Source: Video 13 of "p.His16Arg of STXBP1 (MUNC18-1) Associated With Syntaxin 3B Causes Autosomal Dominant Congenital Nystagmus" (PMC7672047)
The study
The authors found the variant p.His16Arg in a family with inherited congenital nystagmus. To test its function, they express human MUNC18-1, normal or variant, in C. elegans lacking unc-18, the worm counterpart needed for neurotransmitter release, and measure locomotion and aldicarb sensitivity.

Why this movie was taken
It is one of six locomotion recordings, one per strain (wild-type N2, unc-18(e81), and e81 with different transgenes). From the file order, this should be e81 co-expressing normal human MUNC18-1 (GFP-tagged) and p.His16Arg (RFP-tagged) at 1:1 from the snb-1 promoter; the frames carry no label confirming this. A single young adult is filmed on an agar plate with an E. coli OP50 lawn, after 10-15 min of adaptation, through a stereomicroscope. The image is greyscale transmitted light, single panel; no fluorescence is shown. Recordings in the assay lasted one minute; no clock or scale bar is visible. About half of the 600 frames are duplicates.

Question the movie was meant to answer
How does a worm carrying both forms of the human protein move on the plate?

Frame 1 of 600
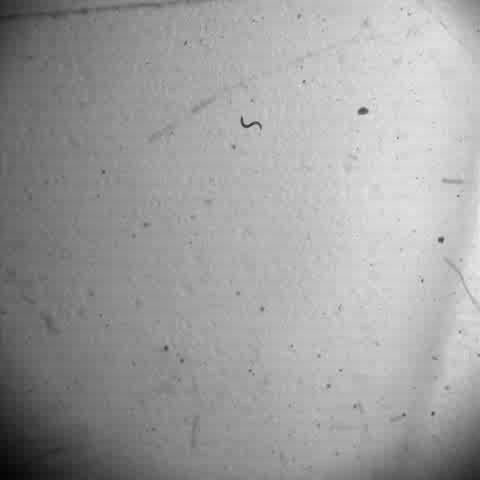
The system is one adult C. elegans whose crawling reads out neurotransmitter release. Body-wall muscle lines its dorsal and ventral sides. In the worm, cholinergic motor neurons contract one side while GABAergic motor neurons relax the other, and passing this alternation along the body makes the wave that pushes against the agar. Each release event needs synaptic vesicles to fuse through SNARE proteins, and UNC-18 binds syntaxin and helps that complex assemble. Without UNC-18, worms are known to be nearly paralysed.

Here, if the file order is right, the worm's neurons lack UNC-18 and instead carry normal human MUNC18-1 and p.His16Arg together, driven by the snb-1 promoter. Good crawling would mean that the mixture supports enough release and that the variant does not block the normal protein; poor crawling could mean interference, but also too little normal protein. Neither protein is visible in transmitted light, so behaviour is the only evidence.

At this moment the worm holds a smooth S, with opposite bends along its length, so opposing muscles are probably contracting in different body regions, as in a crawling wave. A paralysed worm can also rest bent, so one posture shows neither propagation nor direction, and head and tail cannot be told apart yet.

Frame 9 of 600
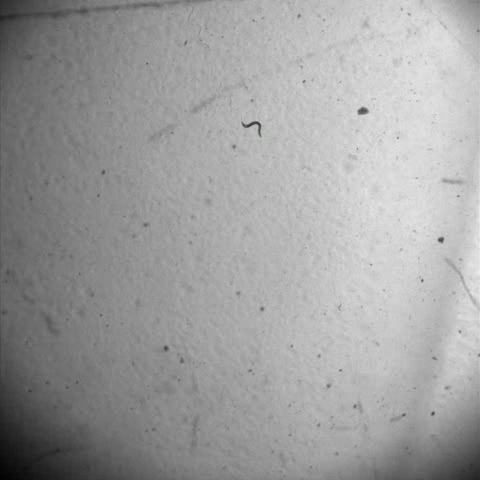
The worm is actively crawling, so enough of its motor circuit is releasing transmitter to drive the body wave. The end nearer the large dark particle pushes out and turns downward, deepening its bend, while the opposite end draws in along the existing curve. The middle bends stay almost in place on the agar as the body slides through them by very roughly a fifth of its length. Relative to the body, the bends therefore travel toward the trailing end, as expected when muscle contraction passes along the body and pushes against the agar.

Underneath, cholinergic excitation on one side and GABAergic relaxation on the other are probably alternating in sequence. This weakens the possibility of a paralysed worm resting bent. Head and tail remain unresolved, so this could be forward crawling or a reversal. So brief a movement also cannot show whether the worm sustains a normal pace, or which form of MUNC18-1 supports the release.

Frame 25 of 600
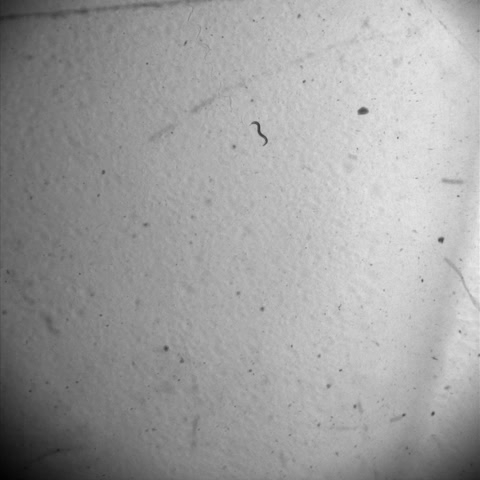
The worm keeps crawling in the same direction, and its leading end now makes bends on alternating sides, so its motor circuit is still producing the rhythm and not just finishing one stroke. The leading end first swings toward the side of the large dark particle, then curls back the other way, while the original crest stays nearly fixed on the agar. The rear of the body is drawn around that crest as the worm advances by very roughly two-fifths of its length.

Because bends appear on both sides, dorsal and ventral muscle are evidently both being recruited in turn, which requires cholinergic drive to each; GABAergic relaxation of the opposite side probably helps keep the curves smooth. Bends starting at an actively swinging leading end make this probably the head and the movement forward, though anatomy does not confirm it. Release is clearly sufficient for coordinated crawling, but a subtle slowing from p.His16Arg would need longer tracking and comparison strains.

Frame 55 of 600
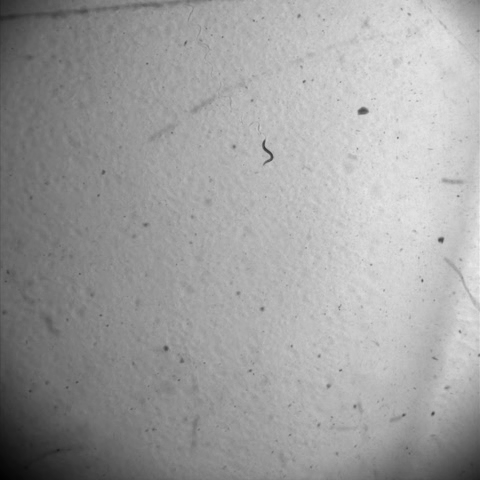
The worm sustains its rhythm through slightly more than one full cycle: the leading end swings from one side to the other and back, each new bend is taken up by the body behind, and the worm slides about 0.7 of its length along its path without a visible stop or reversal. The rear threads along the path laid down by the front and leaves a sinuous groove in the lawn, so contraction is passing backward along the body with little slip.

In C. elegans, this relay is thought to work because forward-driving B-type cholinergic motor neurons sense bending of the segment ahead and excite the next muscles. Each new bend thus probably needs fresh vesicle fusion at many neuromuscular junctions, so release is keeping pace with repeated demand. If the movie spans one minute, a cycle takes about 2.6 seconds and carries the worm about 0.6 of its length, a brisk crawl for an animal on food. Strong interference by p.His16Arg looks less likely, but this is one worm and its genotype is inferred.

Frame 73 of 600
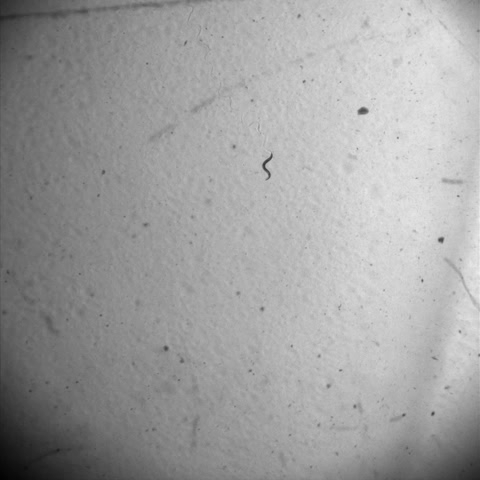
The worm has completed roughly another half-cycle of forward crawling, and its dorsal and ventral muscles have in effect exchanged roles. Its posture is now close to the mirror image of the one before. The bend its leading end was making has become the mid-body crest at nearly the same spot on the agar, while its tail has reached the place of the former crest. The leading tip has swung across and is starting to curl back, beginning the next bend.

The two sides make bends of similar depth, so neither muscle row appears markedly weaker. In C. elegans, cholinergic neurons also excite GABAergic D-type neurons that relax the opposite muscle, but worms lacking GABA can still crawl, so this gait mainly supports adequate cholinergic release. The worm gained about half a body length without pausing, at a pace near that of the earlier cycle, so release shows no sign of running down.

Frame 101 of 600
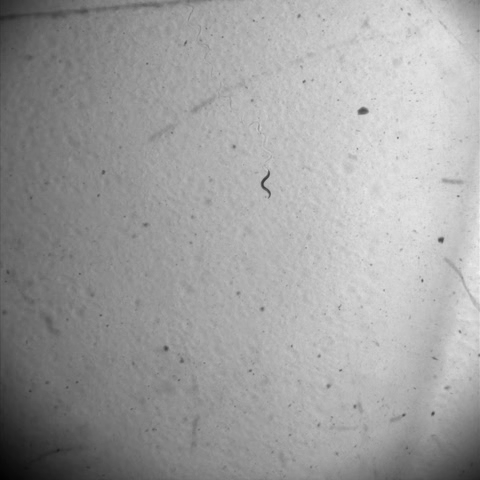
The worm's motor circuit completes another full cycle of probable forward crawling and returns almost exactly to its starting posture, one step further along. Its leading end swings to one side, then back to the other. Midway, its posture is close to a mirror image, showing that both muscle rows take their turn. It gains roughly two-thirds of its length. If the recording lasts one minute, this cycle again took nearly three seconds, so the rhythm has held steady.

The worm also keeps a nearly straight course, leaving a regular groove behind it, so neither side dominates the steering. In C. elegans, AVB interneurons support forward runs, largely through gap junctions with B-type motor neurons, while AVA activity promotes reversals; the absence of a reversal probably means the forward state is holding. Because gap junctions do not need vesicle fusion, the gait tests release most directly at the neuromuscular junctions. Regular crawling still does not rule out a mild release defect, which the aldicarb assay is better suited to probe.

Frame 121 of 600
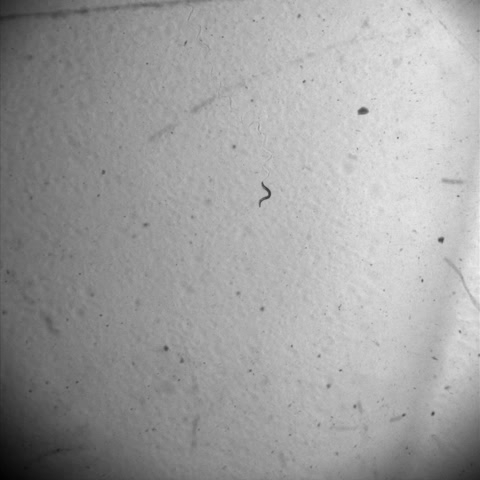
The worm advances by about another half-cycle of probable forward crawling, but with a brief slowing early on. Its leading end first curls tightly while the slide along the path falls to under half its usual rate; it then sweeps across the direction of travel, extends and turns down again, and the pace is restored. The bend it makes becomes the mid-body crest, while the old crest passes toward the tail, leaving the worm in a near mirror-image posture. It gains about 0.36 of its length along its path.

If the recording lasts one minute, this half-cycle took about two seconds, versus roughly 1.4 for the average half of the last cycle, and the dip itself lasted about a second. Wave propagation stays intact, so neuromuscular release still suffices; the change is in pace, not coordination, and it ended by itself.

In wild-type worms, dopamine slows crawling on bacteria and also limits how far speed fluctuates (PMC3374838). Either a modulated speed or a longer head swing could explain this dip, and a brief slowing cannot be attributed to p.His16Arg without longer tracking and comparison strains.

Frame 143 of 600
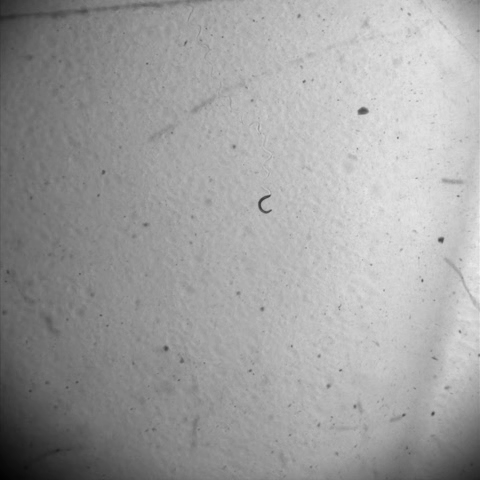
The worm keeps crawling forward, but its alternation gives way to a one-sided bend: one muscle row shortens along almost the whole body while the opposite row lengthens. The old mid-body crest slides off toward the tail, which follows it along the groove. Meanwhile the leading end drives downward, then curls sharply back toward the side of the large dark particle, so the S becomes a deep C.

This could be the start of a turn or only an exaggerated crawling bend; the new heading, not yet visible, would tell them apart. In C. elegans, head motor neurons such as SMD and RIV bias head bending during turns, and B-type neurons carry the bend backward. Similar neurons may be acting here, though which side is ventral is unknown. It is not an omega turn, since the head stays almost half a body length from the tail and no reversal came first.

If the recording lasts one minute, this took about two seconds and gained about 0.4 of a body length. The worm slides at its usual pace at first and slows steadily as the C closes, to under half that pace. Such a deep bend suggests that cholinergic release can drive strong contraction, whatever p.His16Arg contributes.

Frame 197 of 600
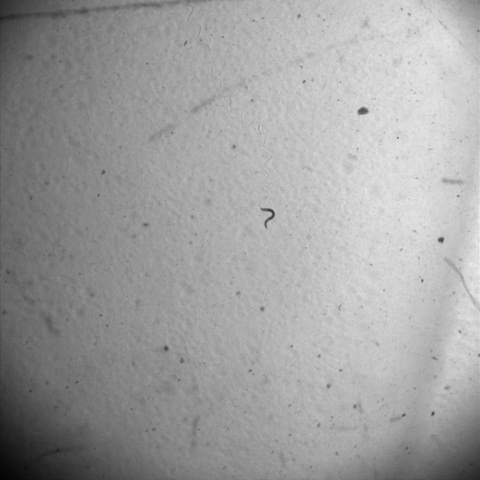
The worm stops almost completely, then resumes probable forward crawling. It holds the deep C with no measurable progress for about one and a half seconds, if the movie spans one minute. Its leading end then flips to the opposite side, turning the C into an S, curls back and extends down its old course. The body follows and the tail leaves the former crest, ending in a roughly mirrored bend. The course is kept, so the C was an exaggerated crawling bend, not a turn.

The held bend suggests that muscle tone persisted while the rhythm stalled. In wild-type worms, activating the RIS interneuron halts crawling in just this manner, with posture and tone kept while motor neuron oscillation stops (PMC6736843), and dopamine slows crawling on food; either could act here, but neither is reported by this movie.

The restart begins at the head and spreads backward, which argues against a lasting failure of release. All of the interval's slide, just over half a body length, comes outside the stop, most of it in the last three seconds at about three-quarters of the initial pace. A mild release deficit cannot be excluded from one worm.

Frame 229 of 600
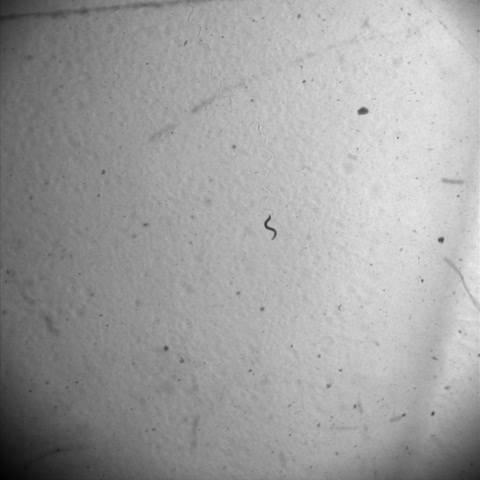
The worm has recovered a continuous crawling rhythm after its stop, so its motor circuit can still drive wave after wave of contraction. Its leading end extends down, curls toward the side of the large dark particle, then swings down again, starting the next bend. Each curve is taken up by the body behind it. The tail slides around the old crest and off it, leaving the wide loop of the exaggerated bend printed in the lawn.

The posture reaches a rough mirror image after about three-quarters of the interval, then moves on to an S with a second bend forming near the leading end. If the recording lasts one minute, this implies a cycle of about four and a half to five seconds, well short of the initial tempo of about 2.6. The worm slides about half its length along its path, but deep bends fold that path, so its net advance is only about a third.

The deep C has given way to ordinary alternating bends, so muscle on both sides is again being recruited in turn. Recovery without a change of course fits a passing change in behavioural state, perhaps modulation by food, better than progressive exhaustion of vesicle release. A mild, constant deficit remains possible.

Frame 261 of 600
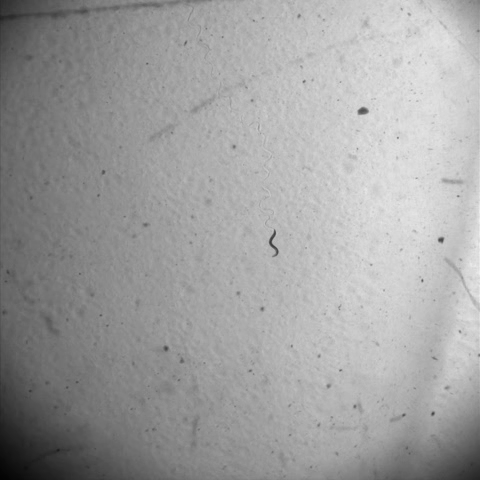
The worm completes roughly one full cycle of probable forward crawling and ends in an S like the one it started with, but longer and shallower. Its leading end barely moves at first, then extends down its course, swings toward the side of the large dark particle and finally curls back. Meanwhile the body passes through a near mirror image, and the tail follows the groove.

If the recording lasts one minute, the mid-body cycle took a little over three seconds, still slower than the initial 2.6 or so, while the slide along the path, about 0.56 of a body length, is close to the initial 0.6 per cycle. What has not returned is tempo: wave shape and grip carry the worm nearly as far per cycle as before, but the pace is about three-quarters of the first ten seconds.

The shallower bends suggest that the circuit is again dividing contraction more evenly between opposing muscles after the exaggerated C. In C. elegans, head motor neurons such as SMD help set head-bend depth, and stretch-sensitive B-type neurons relay it backward, so a smaller head swing could explain the gentler wave. A lower but sustained tempo could reflect a slower behavioural state on food or a mild release limit; this worm alone cannot separate them.

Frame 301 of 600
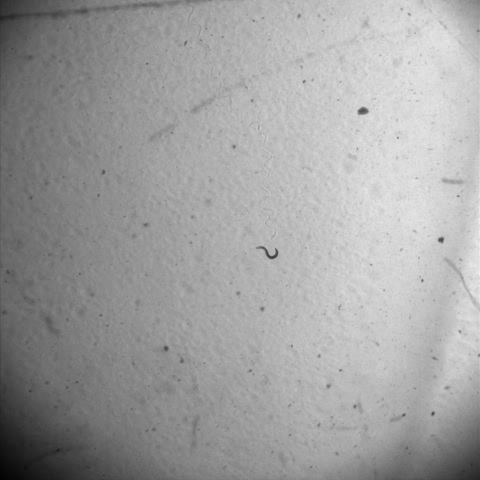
The worm now makes a real turn, powered by one muscle row shortening along much of the body while the opposite row lengthens. Its leading end curls away from the side of the large dark particle until the front half forms a hook and then a nearly closed loop, with the head about a fifth of a body length from the tail. It then bends the other way and extends roughly sideways to the old course. The body follows around the loop, and the tail leaves the groove and reaches about where the front bend had been.

Because the worm keeps sliding forward and no reversal precedes the bend, this is probably a steep forward turn, not a classic reversal-omega. The earlier deep C curled to the opposite side, so strong bending is available to both muscle rows. In C. elegans, SMD neurons contribute to such steering, and similar neurons may be acting here.

If the recording lasts one minute, this took about four seconds, and the worm slid about 0.6 of its length without stopping. Reopening the loop requires the bias to switch sides, so release supports flexible control as well as rhythm, though a mild deficit could still be hidden.

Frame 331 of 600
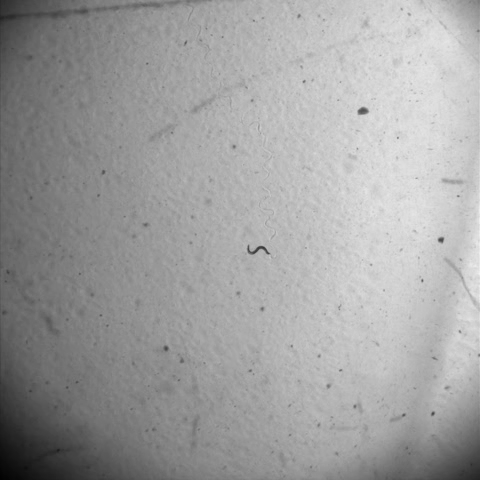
The worm settles into a new course, turned by roughly 120 degrees from the old one, and its motor circuit returns from a steering bias to ordinary alternating bends. The leading end dips to one side to complete a crest, then swings across and curls up steeply on the other side. That crest stays almost fixed on the agar while the body slides through it, and the tail unwinds from the deep bend left by the turn, so the wave still travels backward with little slip.

The posture becomes roughly a mirror image, a little over half a cycle, and the worm slides nearly half its length along its path. If the recording lasts one minute, this took about three seconds, so the tempo is a little over half the initial one and the sliding pace about two-thirds of it. Coordination therefore recovers before speed does. Slowing around a turn or on food could explain this, as could a mild release deficit. The new heading supports a completed turn rather than another exaggerated bend, and suggests that the turning drive, probably from head motor neurons, was transient.

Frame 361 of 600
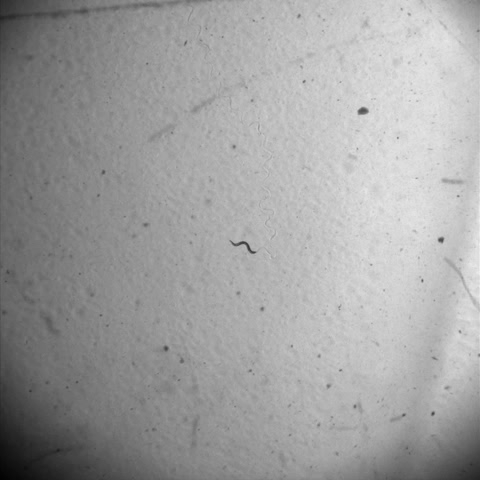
The worm's motor circuit picks up some tempo on the new course, completing about three-quarters of a crawling cycle in the time the previous half-cycle took. Its leading end straightens out of the steep curl, arches over to the other side and extends forward, with the tip just starting to lift again. The trough behind the head stays almost fixed on the agar while the body slides through it, so it ends near the tail, and the newly made crest replaces the old mid-body one.

Halfway through, the posture roughly mirrors the starting one, so both muscle rows still take their turns. If the recording lasts one minute, this took about three seconds and gained about half a body length along the path. That implies cycles of about three and a half to four seconds, slower than the initial 2.6, with an advance per cycle close to the initial 0.6.

The slowest part was therefore probably tied to the turn, but the worm has not regained its first pace. Motor neuron release evidently supports a faster rhythm than during the turn, which argues against progressive failure, though a mild, constant deficit from p.His16Arg remains untested here.

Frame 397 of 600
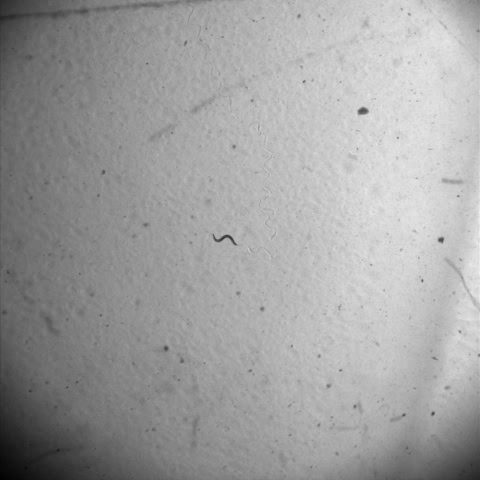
The worm holds a steady forward rhythm on its new course, completing slightly more than one full cycle. Its leading end lifts to one side, arches over and curls down on the other, then extends and lifts again. The starting posture returns shortly before the end, about half a body length further on in a straight line, with a near mirror image midway.

If the recording lasts one minute, that cycle took a little over three seconds, quicker than the one before but still short of the initial 2.6. The worm slides about 0.6 of its length per cycle, as it did at the start. The tail still follows the groove laid by the front, with little slip, so each cycle carries the worm about one wavelength. In C. elegans, proprioceptive coupling between motor neurons helps set that wavelength, so a constant advance per cycle suggests that the coupling is unchanged while the rhythm it relays runs slower.

The rising tempo strengthens the view that the deepest slowing belonged to the turn. Release keeps up with repeated demand, but this cannot reveal how each MUNC18-1 form contributes.

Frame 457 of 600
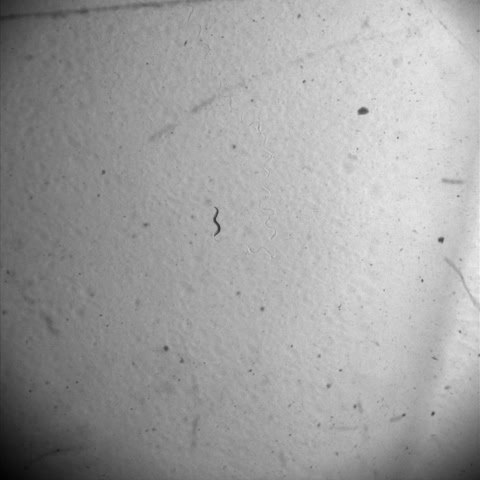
The worm turns a second time, so its circuit again biases contraction strongly to one muscle row and then restores alternation. The head lift that ended the last interval was the start of this turn. Crawling first slows almost to a halt for under a second while the head stays raised; the leading end then curls further, folding the front half into a hook, while the tail is drawn in along the groove. The head swings out to the other side, and the body straightens into a shallow S heading roughly back along the direction of the first course. No reversal comes first, so this again looks like forward steering.

Both turns curve toward the same side of the body, so the same muscle row shortened in each. Whether that row is ventral, the side favoured by RIV neurons, cannot be seen.

If the recording lasts one minute, the hook took about three seconds; the last two or so contain nearly a full head swing and a gain of about a third of a body length, with the new crest fixed on the agar. The next cycle takes about three and a half seconds, shorter than after the first turn, so prolonged slowing is not a fixed cost of turning. The short hesitation before the hook could be the steering decision itself, though that is a guess. Repeated turns could reflect local exploration of food, and a mild release deficit remains possible.

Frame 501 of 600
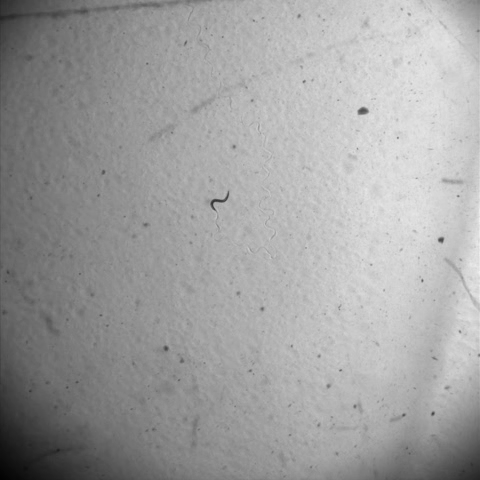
The worm bends steeply again toward the same side of its body as in both earlier turns, so its steering circuit has now favoured the same muscle row three times. The leading end first tips to the other side and straightens, then curls into a hook. It next swings out of the hook and lifts, leaving a deep S angled back toward the first track. The tail advances along the groove throughout, with no reversal. The lifted tip leaves it unclear whether the new heading will hold.

A repeated one-sided bias could come from head motor neurons such as SMD, or from RIV if this row is ventral, but a slight asymmetry in posture or muscle drive could also explain it. Since the deep C bent strongly the other way, the opposite row is not simply weak.

If the recording lasts one minute, the worm slid about four-fifths of a body length along its path in over four seconds, about three-quarters of the initial pace and with no halt as deep as before the second turn. Release thus supports steering and propulsion together late in the movie, still without separating the contributions of the two MUNC18-1 forms.

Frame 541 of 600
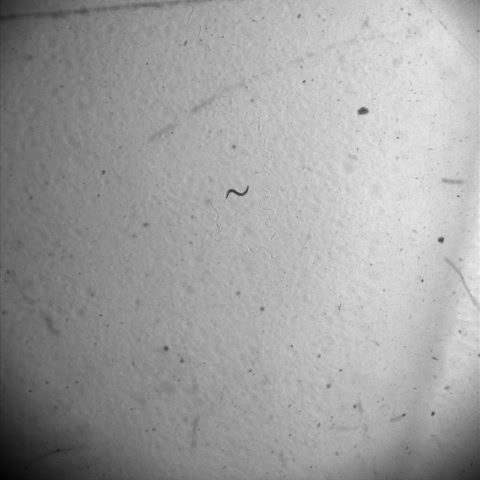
The worm commits to its third turn and returns to ordinary forward crawling, so its circuit again divides contraction evenly between opposing muscles. The lifted head extends, arches over and dips, then lifts again, leaving an S close to the starting posture about one full cycle later. The crest it makes stays nearly fixed on the agar as the body slides through it, and the tail leaves the groove at the turn.

This settles the doubt about the new heading: three same-sided turns have brought the worm round most of a loop, toward its first track. In C. elegans, serotonin and PDF neuropeptide signalling shift feeding worms between local dwelling and roaming; such a state could favour looping, but a steady steering bias would do the same.

If the recording lasts one minute, the cycle took nearly four seconds, slower than the initial 2.6 or so, for a similar slide of roughly two-thirds of a body length. The difference therefore lies in tempo rather than grip or wave shape, within this worm's earlier fluctuations and not attributable to p.His16Arg.

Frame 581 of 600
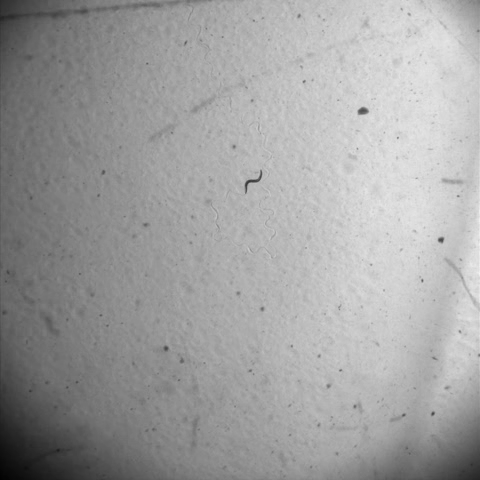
The worm completes another full cycle of probable forward crawling, and its steering now favours the opposite muscle row from the three turns. The leading end first lifts steeply, sweeps over toward the first track, then lifts again. This restores roughly the starting S, but rotated so the course angles back along that track instead of heading straight across it. The crest it makes stays nearly fixed on the agar while the body slides through, with a near mirror image midway.

Midway through the second half, the head comes within about a tenth of a body length of its own early groove and then swings away, so the worm does not join that track. In C. elegans, head motor neurons such as SMD can bias head swings for short periods, which fits this switch of sides better than the steady one-sided bias I offered for the looping. The worm could also be sensing the groove or local bacteria, but nothing here reports it, and one near-contact could be chance.

If the recording lasts one minute, the cycle took a little over four seconds for about three-quarters of a body length along the path, so the pace matches the last cycle. Near the end, release still supports rhythm and flexible steering, with no progressive failure, although a mild deficit remains undetectable here.

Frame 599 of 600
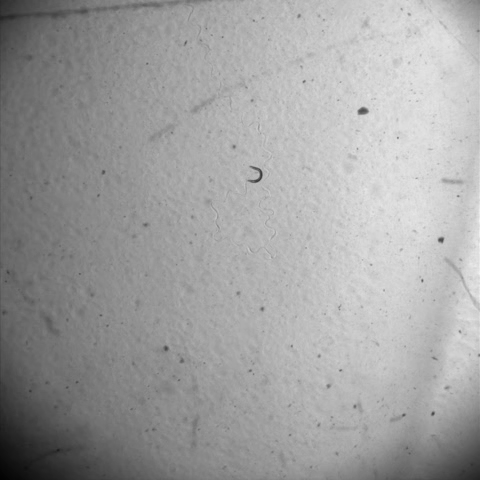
The worm ends the recording by bending sharply while still crawling forward: one muscle row shortens along most of the body and turns the S into a deep C beside its old track. The lifted head curls back away from that track, while the body slides around the new crest, which stays nearly fixed on the agar about a tenth of a body length from the groove. The tail leaves the trough and draws along the groove. No reversal comes first.

The bend is on the side opposite the three looping turns and the same side as the earlier deep C, further weakening a fixed steering bias. The movie ends before showing whether this becomes a turn or, as before, an exaggerated crawling bend; SMD-like head drive could produce either.

If the recording lasts one minute, the worm slid about a third of a body length in under two seconds, the same reduced pace as in the previous cycles, about three-quarters of the initial one. Release therefore supports strong bending and propulsion to the end. If the inferred genotype is right, p.His16Arg does not abolish crawling when co-expressed with normal MUNC18-1, but only the comparison strains and aldicarb assay could reveal a milder effect.

